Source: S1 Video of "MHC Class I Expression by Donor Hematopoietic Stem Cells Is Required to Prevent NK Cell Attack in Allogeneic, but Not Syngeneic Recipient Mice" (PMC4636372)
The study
The authors inject blood stem and progenitor cells (HSPCs), with or without MHC class I molecules, into non-irradiated mice. They use microscopy in living, anaesthetised mice to follow the cells in skull bone marrow, and ask how MHC class I on donor cells affects their treatment by natural killer (NK) cells.

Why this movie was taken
It is part of the time-lapse work on NK cells and donor HSPCs from a different mouse strain. NK cells from BALB/c mice given poly I:C were labelled with the membrane dye DiI (shown green) and injected into BALB/c mice. About 24 h later the mice received HSPCs from B6 mice lacking MHC class I (H2-Kb H2-Db double knockout), labelled with the membrane dye DiD (shown red). Marrow was imaged through the intact skull 1 and 2 days after HSPC injection; which day this movie shows is not stated. Single panel; the printed clock appears to run from 0 to 15 min over 31 frames (about 30 s apart). Scale bar 15 µm.

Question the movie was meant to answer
How do NK cells and donor HSPCs move, and how are they positioned relative to each other over time?

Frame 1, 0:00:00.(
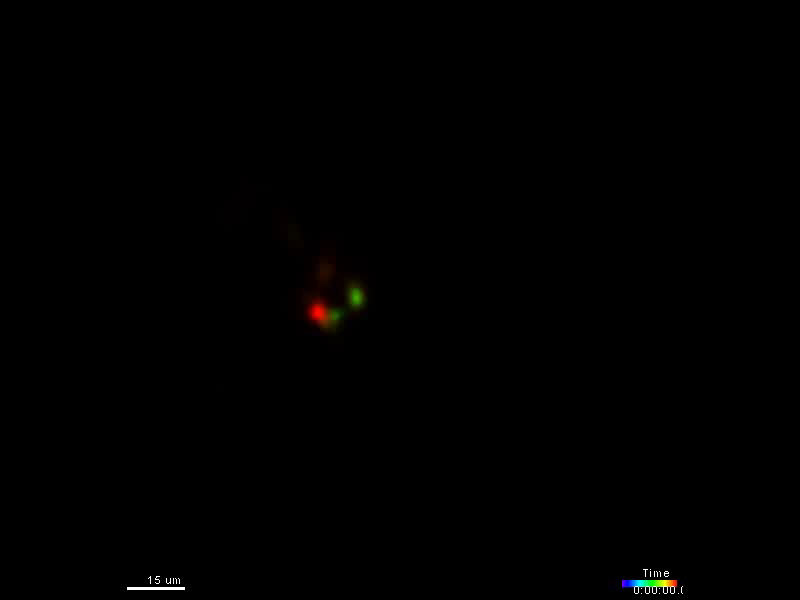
A recipient's natural killer (NK) cells are sharing skull marrow with donor blood stem and progenitor cells (HSPCs) that they may be able to reject. NK cells weigh activating signals against inhibitory receptors, in mice mainly the Ly49 family and CD94/NKG2A, that recognise MHC class I. A donor HSPC lacking H2-Kb and H2-Db provides little of that brake ("missing self"; in mice, rejection of such cells depends on Ly49 receptors, PMC11908779), and poly I:C has already primed these NK cells, probably largely through type I interferon. In other settings an NK cell that tips toward activation stops crawling, forms a synapse and delivers perforin and granzymes. Without irradiation, the recipient's own NK cells and marrow niches remain intact, so the movie asks whether NK cells search past, or stay with, a donor cell.

At the start, one strongly DiD-labelled HSPC, rounded and compact, lies directly beside a weaker DiI-labelled NK cell, or part of one, about 4 µm away centre to centre. A brighter NK cell sits 10 to 11 µm from the HSPC as a distinct body. Signals merge at the pair's border, which fits contact, but the more distant NK cell also gives some signal in the DiD channel. Mixed signal is therefore not proof of contact or of donor membrane on an NK cell; autofluorescence could contribute. A very faint neighbour, stronger in the DiD channel than in DiI, may be an out-of-focus cell or membrane debris. One frame cannot show whether the pairing is stable, or whether any killing is under way.

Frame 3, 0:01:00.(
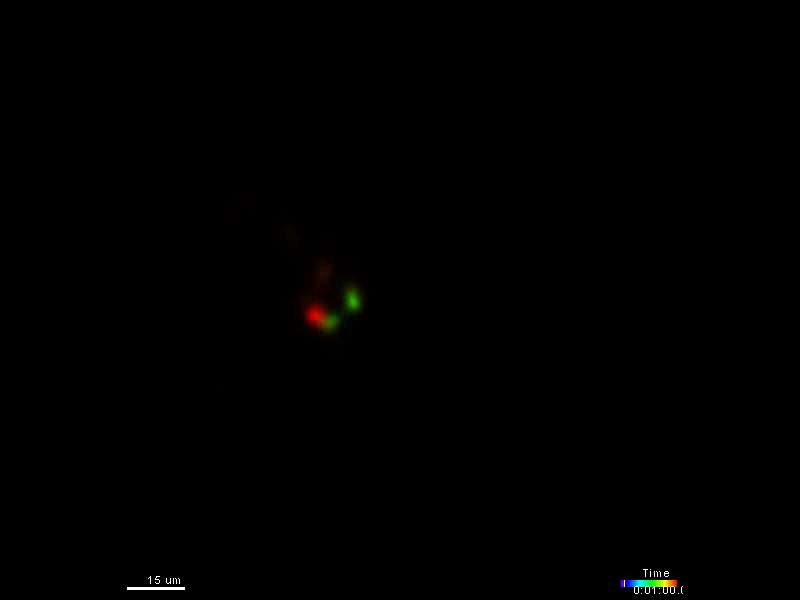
The donor HSPC and its adjoining NK cell stay together through this first minute, so the NK cell is lingering at the donor surface rather than crawling past it. Their centres remain roughly 4 µm apart. The HSPC and the separate NK cell shift about 1 µm in the same direction and keep their 10 to 11 µm spacing, which is best explained by drift of the marrow or the mouse, not by migration. In other tissues, freely crawling NK cells often cover several micrometres per minute, so neither NK cell looks like a fast searcher here, although a minute is too short to call either one arrested.

The adjoining NK cell does change: its uneven DiI signal gathers into a more compact body against the HSPC. It may be remodelling its actin cortex as it probes the donor membrane, but a small focus shift could produce the same change. The HSPC stays whole and rounded, with no blebbing or fragmentation, so nothing here indicates killing.

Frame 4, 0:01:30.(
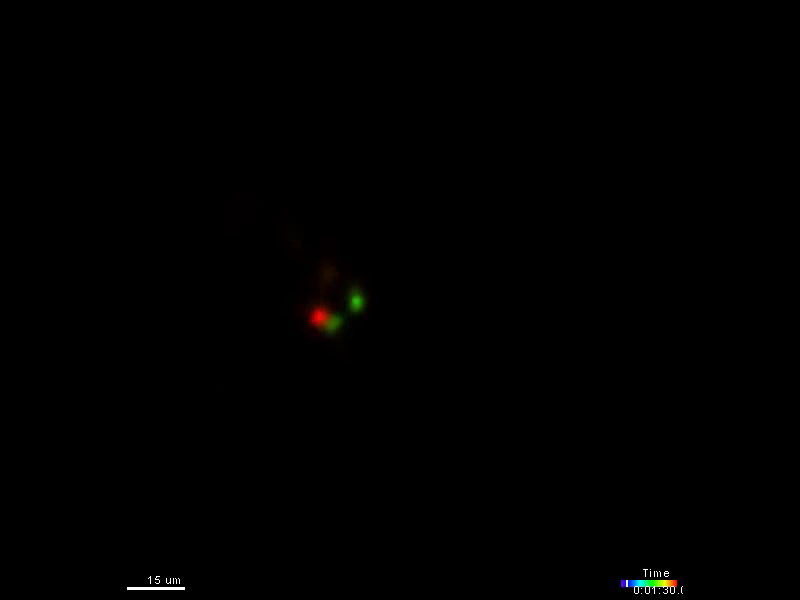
The donor HSPC and its adjoining NK cell remain paired, and neither NK cell shows migration of its own. The HSPC, both NK cells and even the very faint neighbouring signal all shift about 1 µm the same way. This strengthens the drift explanation, because independently crawling cells would be unlikely to keep the same geometry. The pair stays about 4 µm apart centre to centre, and the second NK cell stays 10 to 11 µm from the HSPC without coming closer to join it.

The adjoining NK cell now looks slightly broader along the donor's border, so the compaction suggested at one minute has not progressed; that change was probably focus or flicker rather than cortical remodelling. Ninety seconds of continued proximity fits adhesion, probably through integrins such as LFA-1, but two cells held in neighbouring marrow spaces would look the same. The HSPC remains compact and keeps its DiD signal, with no visible sign of damage. Membrane dyes do not report synapse formation or granule release.

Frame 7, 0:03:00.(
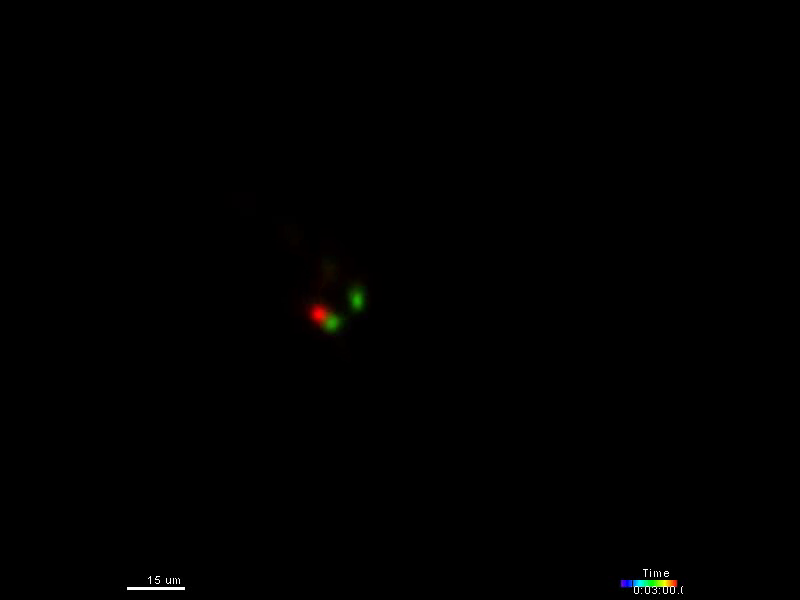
The adjoining NK cell stays with the donor HSPC through three minutes, about 4 µm apart centre to centre, and seems to round up beside it. Its DiI signal goes from a dim smear along the donor's border to a brighter, compact body over successive frames, so the compaction I had put down to flicker has returned and is more sustained. An NK cell that stops crawling and draws in its trailing edge could round up like this. A small depth change that brings more of this NK cell into view could do the same, so I cannot call it activation.

The faint neighbour fades over the same period, but only in the DiD channel; its weak DiI signal holds. The second NK cell likewise loses part of its DiD-channel signal while its DiI stays about level, and the edge of the HSPC changes little. A focus shift should dim both channels, so bleaching of a weak fluorophore other than the donor's dye, perhaps autofluorescence, fits better.

The HSPC shifts by less than 1 µm and the NK cell beside it by even less, so their shared border is essentially kept. The second NK cell remains 10 to 11 µm from the HSPC, still not recruited. The HSPC remains round and strongly DiD-labelled, so prolonged proximity has produced no visible damage.

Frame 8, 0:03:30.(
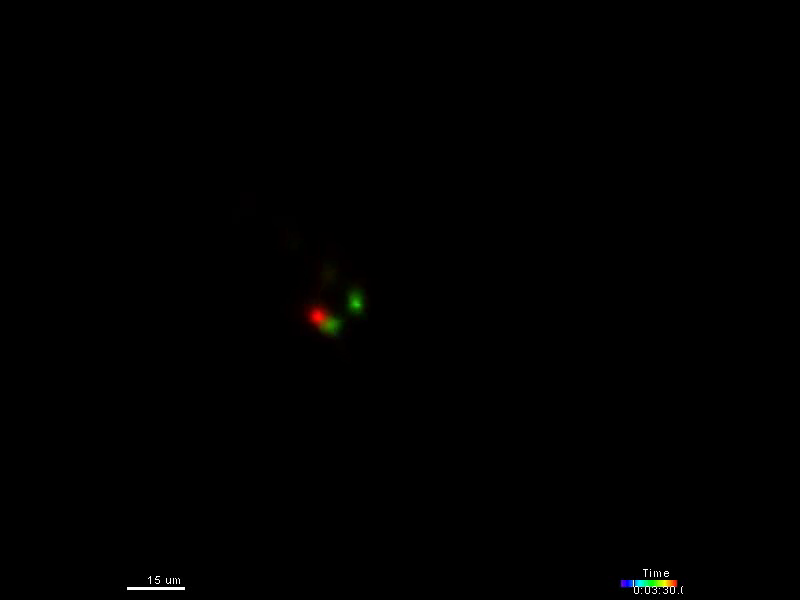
The adjoining NK cell still holds its place against the donor HSPC at three and a half minutes, but its rounding has not lasted. Its DiI signal is dimmer and spread more broadly along the donor's border, so my earlier reading of a sustained compaction was too strong. The NK cell may be flattening and re-probing the donor membrane. More simply, it may have been sampled at a slightly different depth, since shape changes that reverse within 30 seconds are hard to separate from focus jitter.

The HSPC, both NK cells and the faint neighbour all shift by somewhat under 1 µm in the same direction, again pointing to tissue drift. The pair keeps its roughly 4 µm spacing and the second NK cell remains about 10 µm from the HSPC, so proximity is maintained without new recruitment. The HSPC stays compact and strongly DiD-labelled, with no visible damage.

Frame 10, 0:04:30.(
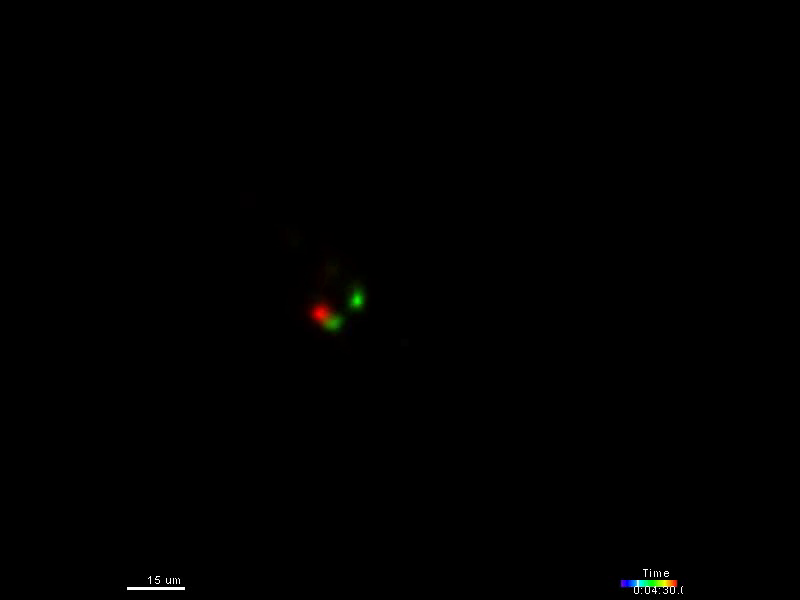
The donor HSPC and its adjoining NK cell remain a stable pair at four and a half minutes, still about 4 µm apart centre to centre. Most of the roughly 1 µm shift comes in the last 30 seconds and is shared by both NK cells and the faint neighbour, so the marrow probably moved in a small step, perhaps with the mouse's breathing or a relaxation of the tissue. The pair keeps its orientation through this step, as expected of adherent cells, but also of cells confined in the same pocket.

The adjoining NK cell again looks slightly more compact, within its earlier back-and-forth range, so I do not read it as a response to missing MHC class I. The second NK cell stays about 10 µm from the HSPC; it is neither recruited nor visibly searching. The HSPC keeps a compact, strongly DiD-labelled body, so the contact, if real, has not visibly damaged it.

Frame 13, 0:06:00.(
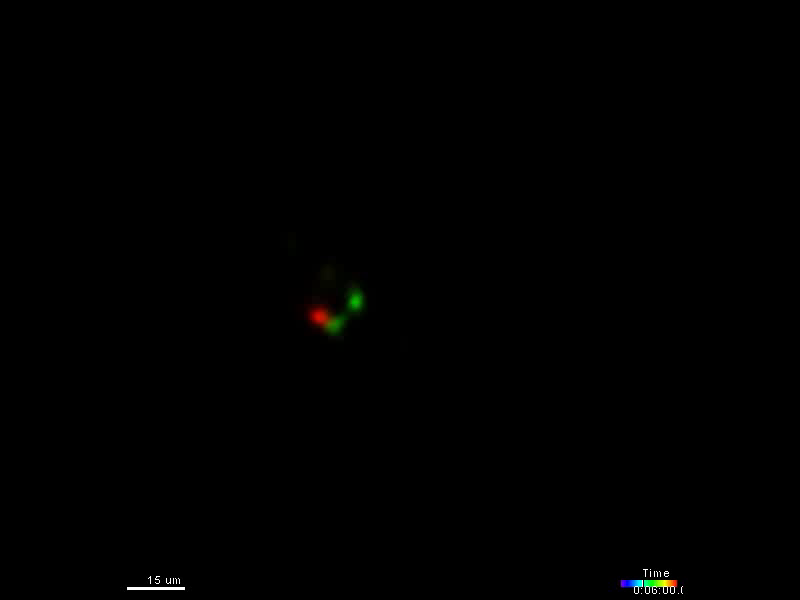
The adjoining NK cell keeps its place beside the donor HSPC through six minutes, and its DiI-labelled membrane now seems to reach toward the second NK cell. A dim slope of signal on that side is hinted at by five minutes and strengthens in each frame to six, when it nearly bridges the gap and has roughly doubled. An actin-driven protrusion probing the marrow could do this, and a build-up over three frames is less like random flicker. Slight defocus remains possible, since the HSPC and second NK cell both blur and lose peak brightness a little at six minutes. A weaker trace also lay in this gap in the first minute. My earlier description of the second NK cell as a distinct body now looks too firm: two bodies only about 8 µm apart could be parts of one elongated NK cell.

The HSPC stays about 4 µm from the adjoining body and about 10 µm from the second. The HSPC shifts by just under 1 µm and the two DiI bodies by about half that, so only part of the motion is shared drift. The difference is still too small to count as crawling. The HSPC remains rounded, without blebs or fragments, and its slight dimming is not evidence of killing.

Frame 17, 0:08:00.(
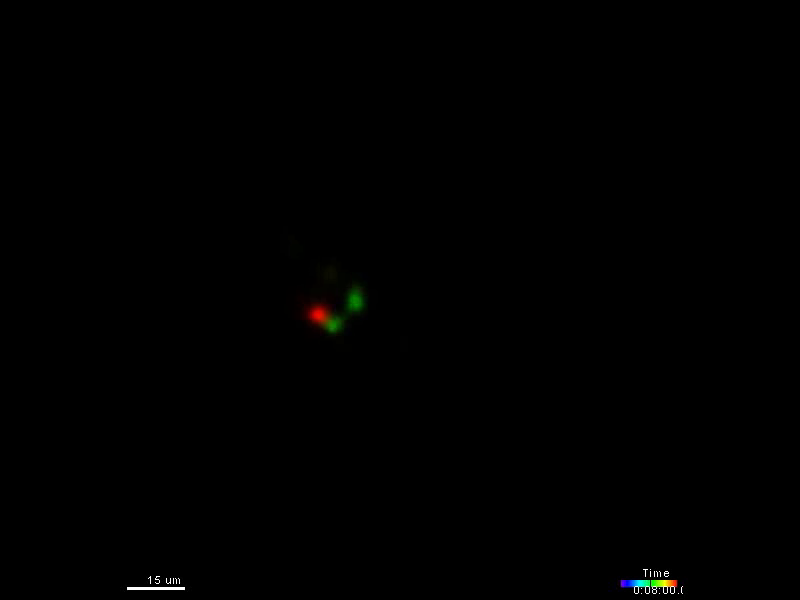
The NK cell beside the donor HSPC stays put through eight minutes, but it does not keep up its apparent reach toward the second NK cell. The DiI-labelled slope largely fades within 30 seconds, and the body then rounds up against the HSPC, leaving only a faint trace in the gap by eight minutes. A short-lived actin protrusion could be withdrawn this quickly. Focus jitter remains as likely, because this body brightens while the second dims, as a slight tilt or depth change would produce. The lingering trace keeps one elongated NK cell possible.

The HSPC regains its DiD signal within 30 seconds and remains compact, so its dimming at six minutes was not loss of labelled membrane. The pair stays 4 to 5 µm apart centre to centre, and the second body about 10 µm from the HSPC. This long proximity is compatible with adhesion or a shared pocket, without visible damage or recruitment; eight minutes may also be too short for killing to show.

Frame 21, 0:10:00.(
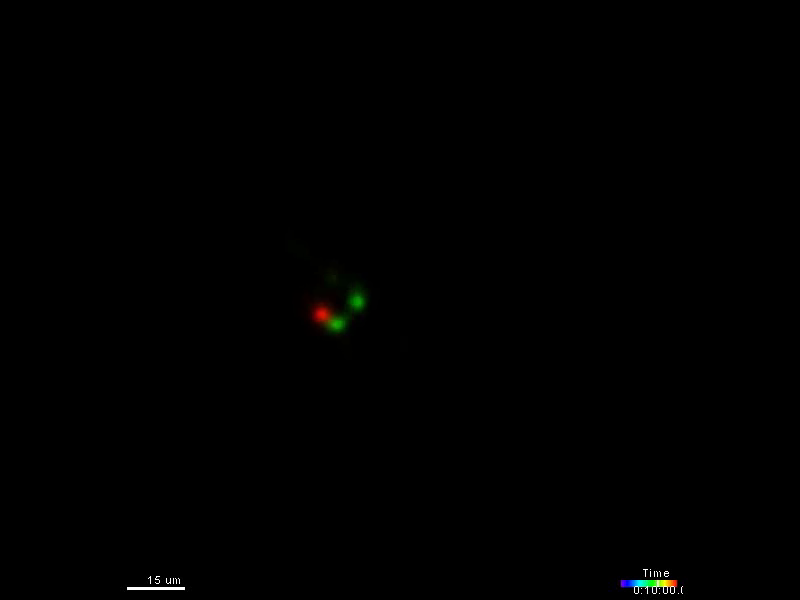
The NK cell beside the donor HSPC stays with it through ten minutes, and more of its body now seems to lie in the imaged plane. Its DiI signal strengthens over about ninety seconds into a fuller oval along the donor's border, now about as bright as the second body. My opening description of it as the weaker signal therefore probably reflected depth, not a smaller cell or less dye. Spreading on the donor surface could also broaden it, but the second body brightens over the same period, so a focus change is the simpler explanation.

The HSPC behaves differently: its DiD signal slips a little in nearly every frame over these two minutes, by nearly a fifth in all, while DiI holds. Bleaching of DiD under repeated scanning is the likeliest cause of so gradual a loss, though a slow depth change could add to it. The cell stays rounded and without fragments, and the adjoining NK cell gains no DiD, so nothing points to killing or to membrane uptake.

In the last 30 seconds the HSPC and adjoining NK cell shift about 1.1 µm together and the second body about 0.7 µm the same way, another small tissue step. The pair keeps its 4 to 5 µm spacing, and the second body stays about 10 µm from the HSPC. A faint trace still links the two DiI bodies, so one elongated NK cell remains possible.

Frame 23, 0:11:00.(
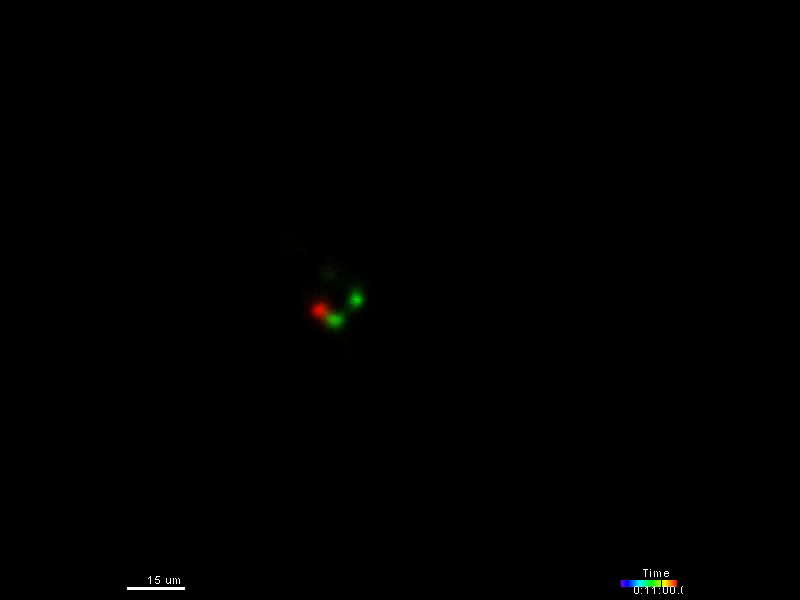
The donor HSPC and its adjoining NK cell remain together through eleven minutes, and another small tissue step fails to separate them. All three bodies hold nearly still for the first 30 seconds, then shift the same way in the next 30. The pair moves about 1.3 µm but the second DiI body only about 0.7 µm, so the marrow is probably deforming a little rather than sliding as one block. That difference is too small to count as crawling. The adjoining NK cell moves with the HSPC rather than with the other DiI body, as adhesion or a shared pocket would predict. The pair keeps its 4 to 5 µm spacing, and the second body stays about 10 µm from the HSPC.

The HSPC's DiD signal sharpens at ten and a half minutes, but its total does not recover, so the slow loss seen by ten minutes is lasting and still fits dye bleaching. The cell remains compact, with no visible damage. The adjoining NK cell largely keeps its fuller oval while the second body looks tighter and brighter. The faint trace between them persists, now somewhat stronger, leaving one elongated NK cell possible.

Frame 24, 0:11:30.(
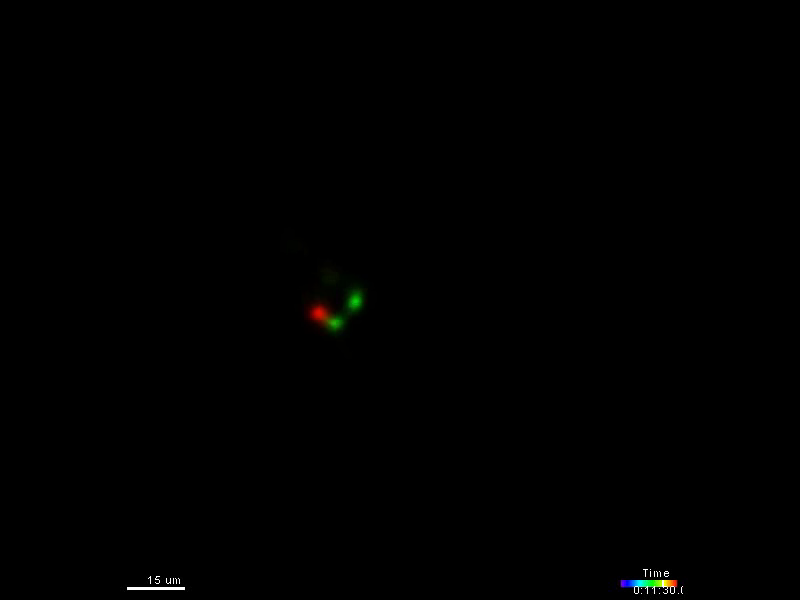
The donor HSPC and its adjoining NK cell stay together as the marrow largely swings back from its previous step. The pair shifts by a little over 0.8 µm, mostly opposite to the move before eleven minutes, while the second DiI body follows at about 0.6 µm. To-and-fro motion like this fits tissue relaxation or the mouse's breathing better than a steady creep or a crawling cell. The second body has now moved less than the pair in both directions, which fits slight tissue deformation or a more firmly held second body. Spacings of 4 to 5 µm and about 10 µm barely change.

The adjoining NK cell loses the fuller oval it gained around ten minutes, which argues against lasting spreading on the donor surface. Meanwhile the second body lengthens, with its lower end tilting toward the first, and the faint trace between them persists. One elongated NK cell shifting its bulk away from the donor could look like this, but so could a small tilt or depth change. The HSPC remains rounded and well labelled, with no visible damage.

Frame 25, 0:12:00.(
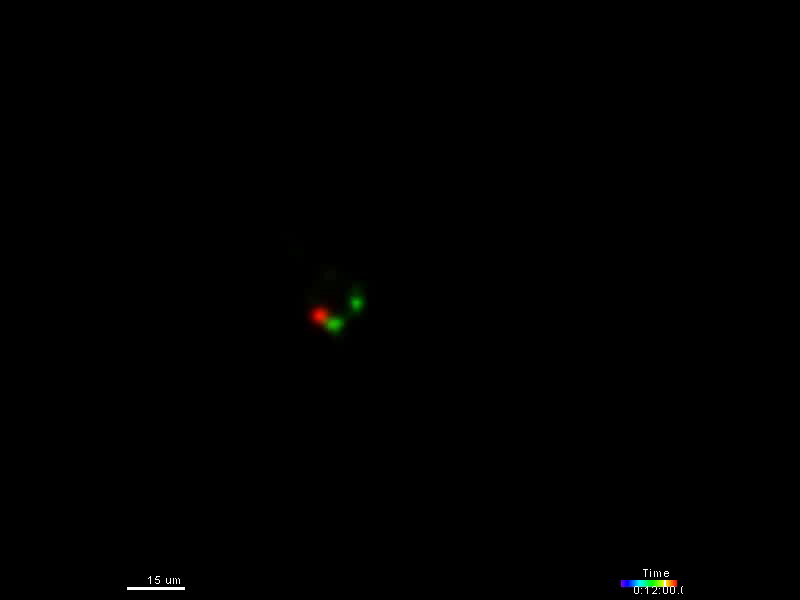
The NK cell beside the donor HSPC keeps its hold at twelve minutes and regains a fuller, brighter body along the donor's border, so its shrinkage at eleven and a half minutes was not the start of detachment. The second DiI body does the opposite: it dims and tightens, leaving a faint tail on the side away from the adjoining NK cell. One elongated NK cell moving its bulk back toward the donor could produce this exchange, and a faint trace still spans the gap. Yet the swing reverses the previous one within 30 seconds, so tilt or depth change is more likely.

The HSPC and second body shift by about 0.6 µm and the adjoining NK cell by less, so the second body's lag has not continued, weakening the idea that it is held more firmly. The pair stays 4 to 5 µm apart, and the HSPC remains compact and brightly labelled, with no visible damage.

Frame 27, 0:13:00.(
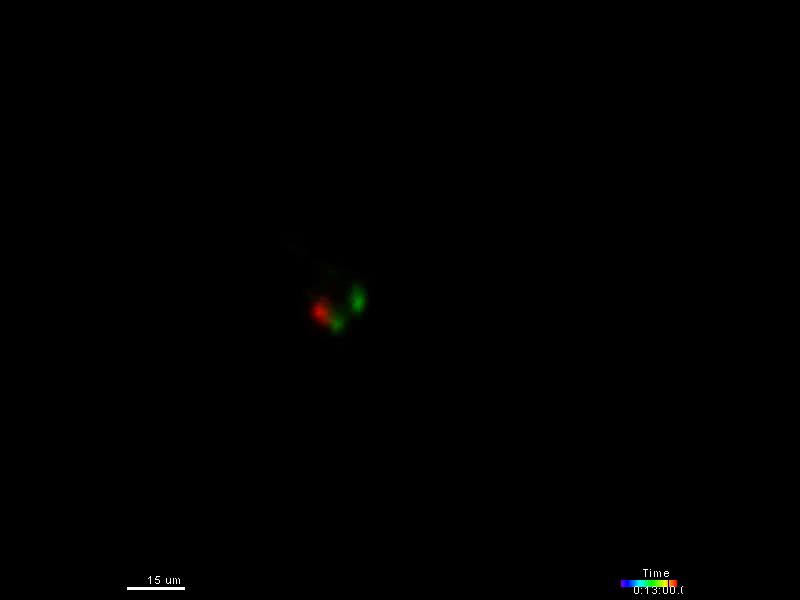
The donor HSPC and its adjoining NK cell hold steady until twelve and a half minutes. In the next 30 seconds the HSPC loses its neat round outline: its DiD signal loses peak brightness and lengthens, although its total hardly changes. The NK cell's bulk dims by about half and shrinks, leaving a faint DiI haze alongside the donor, and the second DiI body lengthens too. An HSPC being pulled by an adherent neighbour, or starting to change its own shape, could look like this. Yet the tissue steps by about 1 µm at the same moment and the distant second body is drawn out as well, which favours movement during the scan, perhaps with a depth change. I would not read it as membrane damage unless it persists.

The HSPC moves most in this step, about 1.2 µm, the adjoining NK cell about 0.7 µm and the second body about 0.5 µm, all in broadly the same direction. The pair stays 4 to 5 µm apart, barely wider than 30 seconds earlier, and their signals still meet, so this is not detachment. The second body remains about 10 µm from the HSPC, still not recruited.

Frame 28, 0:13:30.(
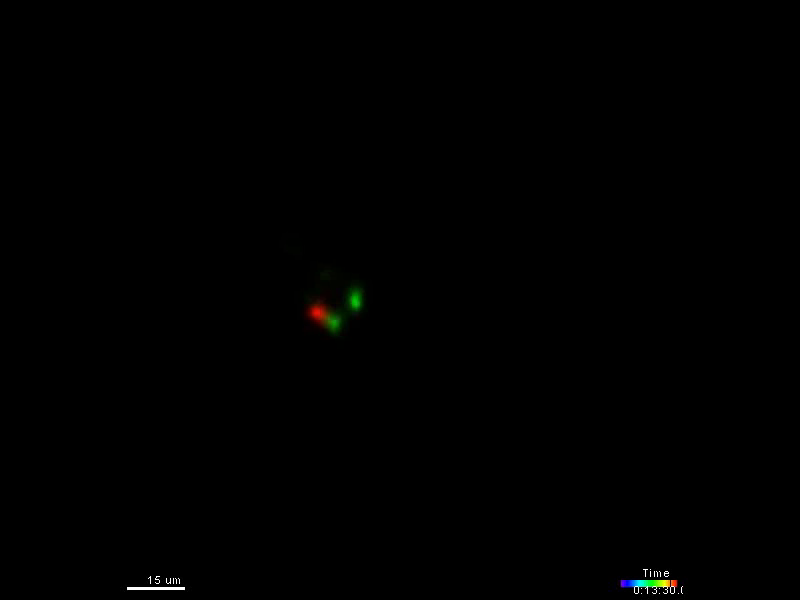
The donor HSPC and its adjoining NK cell both recover within 30 seconds, so the disturbance at thirteen minutes was not membrane damage. The HSPC's DiD signal gathers again into a bright, compact body without any gain in total, and the NK cell regains a fuller DiI body against it. The second DiI body also brightens and tightens, and recovery in all three at once points to movement during the scan or a passing change in depth.

The HSPC does keep a dim DiD taper toward the NK cell, where the two labels overlap. Adherent membranes stretched between the cells could do this, and NK cells elsewhere can take up target membrane (trogocytosis). However, the DiD signal over the NK cell is no higher than at twelve and a half minutes, so overlap in depth or blur explains it as well.

All three bodies shift the same way by 0.6 to 0.9 µm, the adjoining NK cell the most, so they again move largely as one piece of tissue. The pair stays about 4.5 µm apart, and the second body remains about 10 µm from the HSPC, not recruited.

